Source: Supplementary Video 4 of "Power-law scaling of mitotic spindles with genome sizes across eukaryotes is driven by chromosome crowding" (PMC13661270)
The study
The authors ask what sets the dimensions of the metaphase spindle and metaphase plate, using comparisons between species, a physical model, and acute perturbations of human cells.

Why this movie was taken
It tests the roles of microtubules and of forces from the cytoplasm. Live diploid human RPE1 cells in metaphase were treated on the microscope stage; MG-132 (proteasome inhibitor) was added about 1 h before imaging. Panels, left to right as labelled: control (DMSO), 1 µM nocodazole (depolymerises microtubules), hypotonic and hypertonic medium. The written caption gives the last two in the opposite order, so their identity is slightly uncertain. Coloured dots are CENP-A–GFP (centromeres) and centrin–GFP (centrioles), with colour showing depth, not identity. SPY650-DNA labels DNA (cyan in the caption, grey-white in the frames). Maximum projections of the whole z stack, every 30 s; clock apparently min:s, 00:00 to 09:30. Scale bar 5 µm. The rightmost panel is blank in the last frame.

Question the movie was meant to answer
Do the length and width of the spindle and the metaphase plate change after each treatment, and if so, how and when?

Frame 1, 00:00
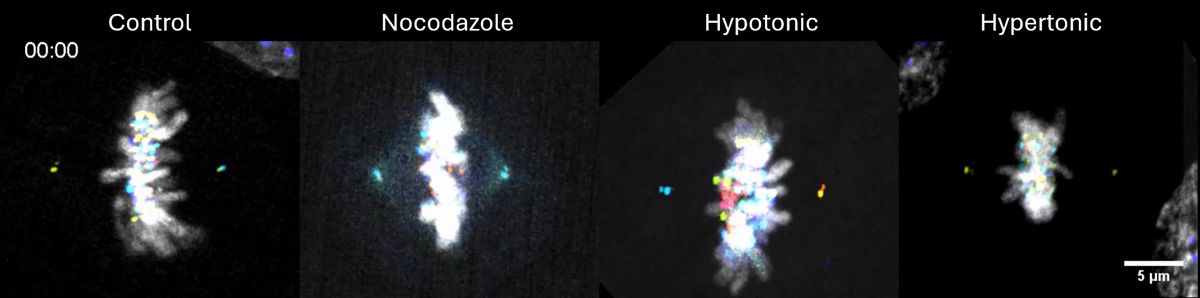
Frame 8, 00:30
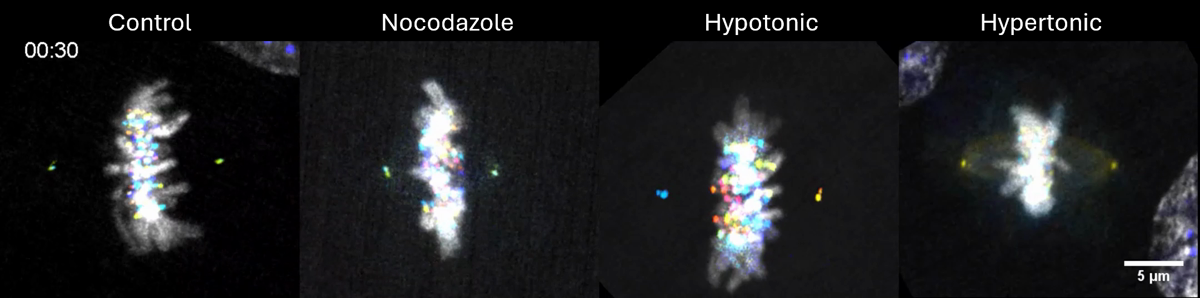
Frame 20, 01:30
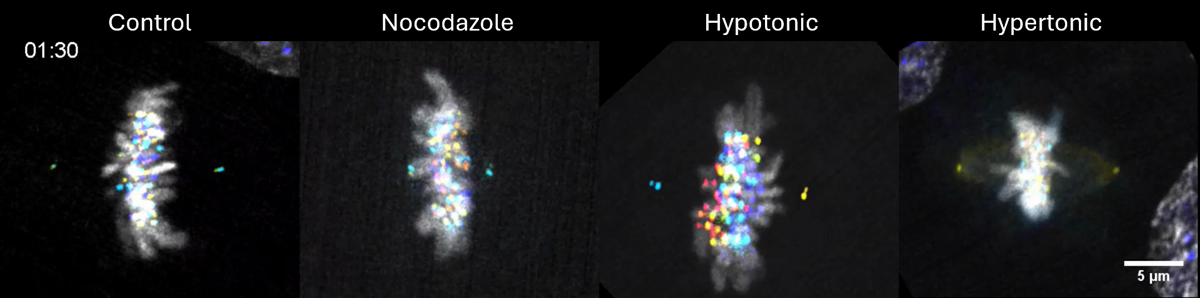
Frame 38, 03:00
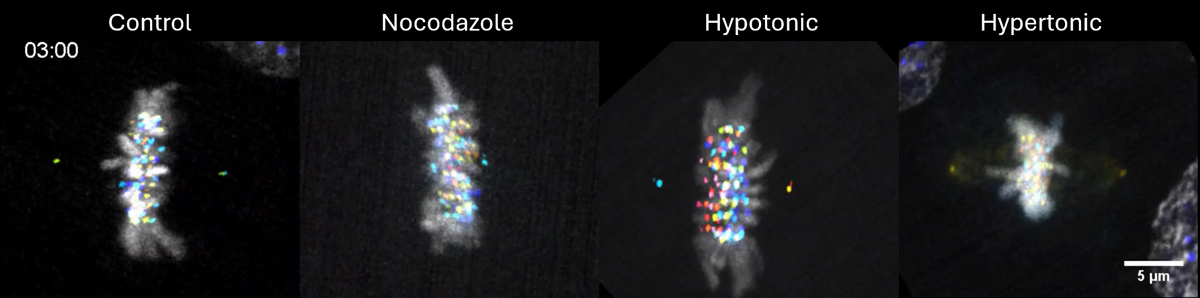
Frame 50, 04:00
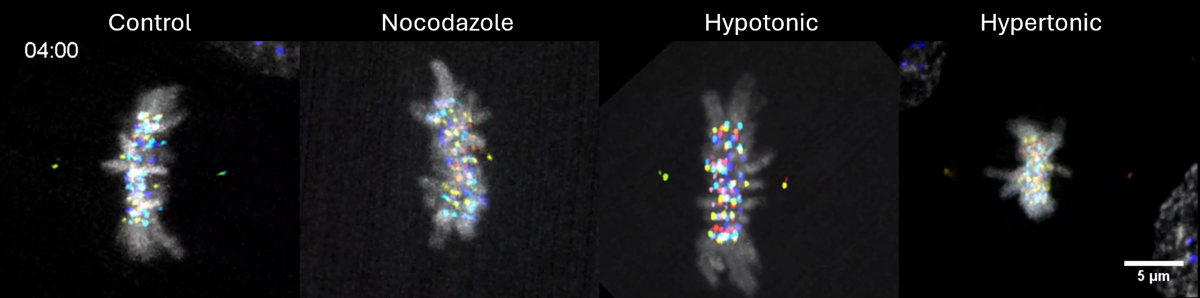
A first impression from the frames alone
Chromatin appears to respond to osmotic shift much earlier than the spindle. Frames: hypotonic chromatin spreads from about 16 to 18 µm by 02:00, when the spindle has lost little length. The hypertonic chromatin is already compact in the first frame and changes little (9.5 to 8.3 µm), while its spindle lengthens for over 8 min. Inference: chromosomes track water and ions quickly, whereas spindle length follows a slower variable such as microtubule turnover. Two time scales in one cell would help separate crowding of chromatin from control of spindle length. Early display scaling and natural variation in plate size weaken this.

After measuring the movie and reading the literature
Chromosomes seem to spread before the spindle shortens
In one human cell in diluted medium the row of chromosomes reached most of its final length in about two minutes while the spindle was only a quarter of the way through its shortening, but a cell given no osmotic shock lengthened just as fast and the concentrated-medium cell showed little lag.

The first reader proposed that chromosomes follow water and ions quickly while spindle length follows a slower process. That needs pre-treatment frames, three-dimensional chromatin volume, an isotonic exchange control and several cells. None is available, and the only specificity test in the movie came out against it.

What is seen: in the one hypotonic cell, projected chromatin length rises from 16.8 to 18.5 µm by 2:00 and then levels off, while pole separation falls steadily from 13.1 to 8.2 µm. By 2:00 chromatin has made 0.83 of its change and the spindle 0.25. Five of six thresholds agree; the sixth shows almost no growth. Because the DNA signal dims threefold, I added a tip measure that follows local brightness: 16.2 to 18.1 µm by 2:00, 81% of the total. The lengthening is thus probably real, and lies in arms at the plate edges. My two centromere measures disagree, one flat and one narrowing; neither widens.

What speaks against an osmotic cause: the nocodazole cell, at normal osmolarity, lengthens by 2.7 µm in the same 2 min, more than the hypotonic 1.95. The DMSO cell gains only 0.42 µm then, but changes by up to 1.78 µm over another 2-min window, so one such change is weak evidence. The hypertonic plate is not finished early: it shrinks gradually, half-time 3-3.5 against 4.5 min for the spindle, and without an earlier frame its small start cannot be told from a small plate. A clear lead therefore exists in 1 of 2 osmotic cells.

Arms fanning out of a packed plate, or a tilted plate turning (the poles start at different depth colours), would look the same in projection. Swelling, ions and microtubule turnover remain untested.

The source paper states the hypertonic half: immediate plate narrowing, gradual spindle elongation, with microtubule dynamics suggested for the slower change. For hypotonic shock it reports no immediate effect across 20 or more cells and gradual plate widening, against a fast phase. Fig. 5 and Extended Data Fig. 6 could not be viewed; the peer-review text repeats the same statements, and the Reporting Summary page viewed adds nothing on timing. Rapid hyperosmotic collapse of mitotic chromosomes, hypotonic lengthening over hours, crowding-dependent chromosome volume and dilution-reduced spindles are known.

What is left is modest: an early arm extension in one hypotonic cell, cause unknown. The general chromatin-first claim is plausible, largely anticipated, and not demonstrated here.

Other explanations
1) Arm repositioning, not swelling. For: nocodazole does it with no osmotic shift; hypotonic arms visibly fan at both ends; no centromere measure widens. Against: the DMSO cell does not do it in its first 2 min. Cause of the trigger untested. About 0.45.
2) Turning of a tilted plate or spindle. For: hypotonic poles begin at different depth colours and later become alike; one centromere span measure falls 10.8 to 8.8; DMSO length alone wanders by up to 1.78 µm in 2 min. Against: pole distance falls monotonically, and tilt toward the spindle axis alters apparent thickness more than length (inference). About 0.2.
3) Display effects. For: saturation, threefold dimming, no early growth at one threshold, clipped hypertonic frames. Against: tip half-maximum, which follows local brightness, gives the same gain. About 0.1 as main cause.
4) Osmotic swelling or decompaction of chromatin, the first reader's view. About 0.25 as main cause.
5) For the hypertonic start: a small plate by nature or collapse before frame 1; not separable. The paper's mean immediate narrowing (~18%) is smaller than the gap to this control cell (about 10 against 15 µm), so cell variation or projection probably contributes (inference).

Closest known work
Nearest: PMC13661270 (source, opened): same cells; immediate plate narrowing before slow spindle elongation in hypertonic medium, and microtubule dynamics proposed for the slow variable. Differs: hypotonic plate change called gradual. PMC6973338 (opened): hyperosmotic collapse of mitotic chromosomes, described as very rapid; fixed HL-60/S4 cells at 30 min, no spindle kinetics. PMC8535785 (opened): hypotonic medium lengthens metaphase chromosomes on spreads at 1 and 8 h; no minutes-scale data or spindle. PMC3335069 (opened): isolated chromosome volume varies inversely with crowder concentration; in vitro. PMC12173940 (opened): cytoplasmic dilution reduces spindle volume in ES cells; I found no chromatin timing in the passages read. Left as new: only an arm extension within about 2 min of hypotonic exchange, in 1 cell, of unknown cause. Nine searches found no paired chromatin and spindle time course besides the source.

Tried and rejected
Mask area as swelling: not monotonic (hypotonic 76, 85, 73, 87 µm²) and threshold-bound; rejected. First hypotonic lengths cropped the plate top late; remeasured. Automatic poles failed in control, nocodazole and late hypertonic frames; hypertonic re-tracked, control and nocodazole pole distances not used. Constant centromere band: claimed in my first draft, withdrawn because two measures disagree (9.4 throughout; 10.8 to 8.8). Hypertonic tip-measure totals in a check include the clipped frames, so its printed fraction is not used. First centromere script crashed. Interphase neighbours as osmotic control: cut by the panel edge. Video 3 baseline: unsuitable.

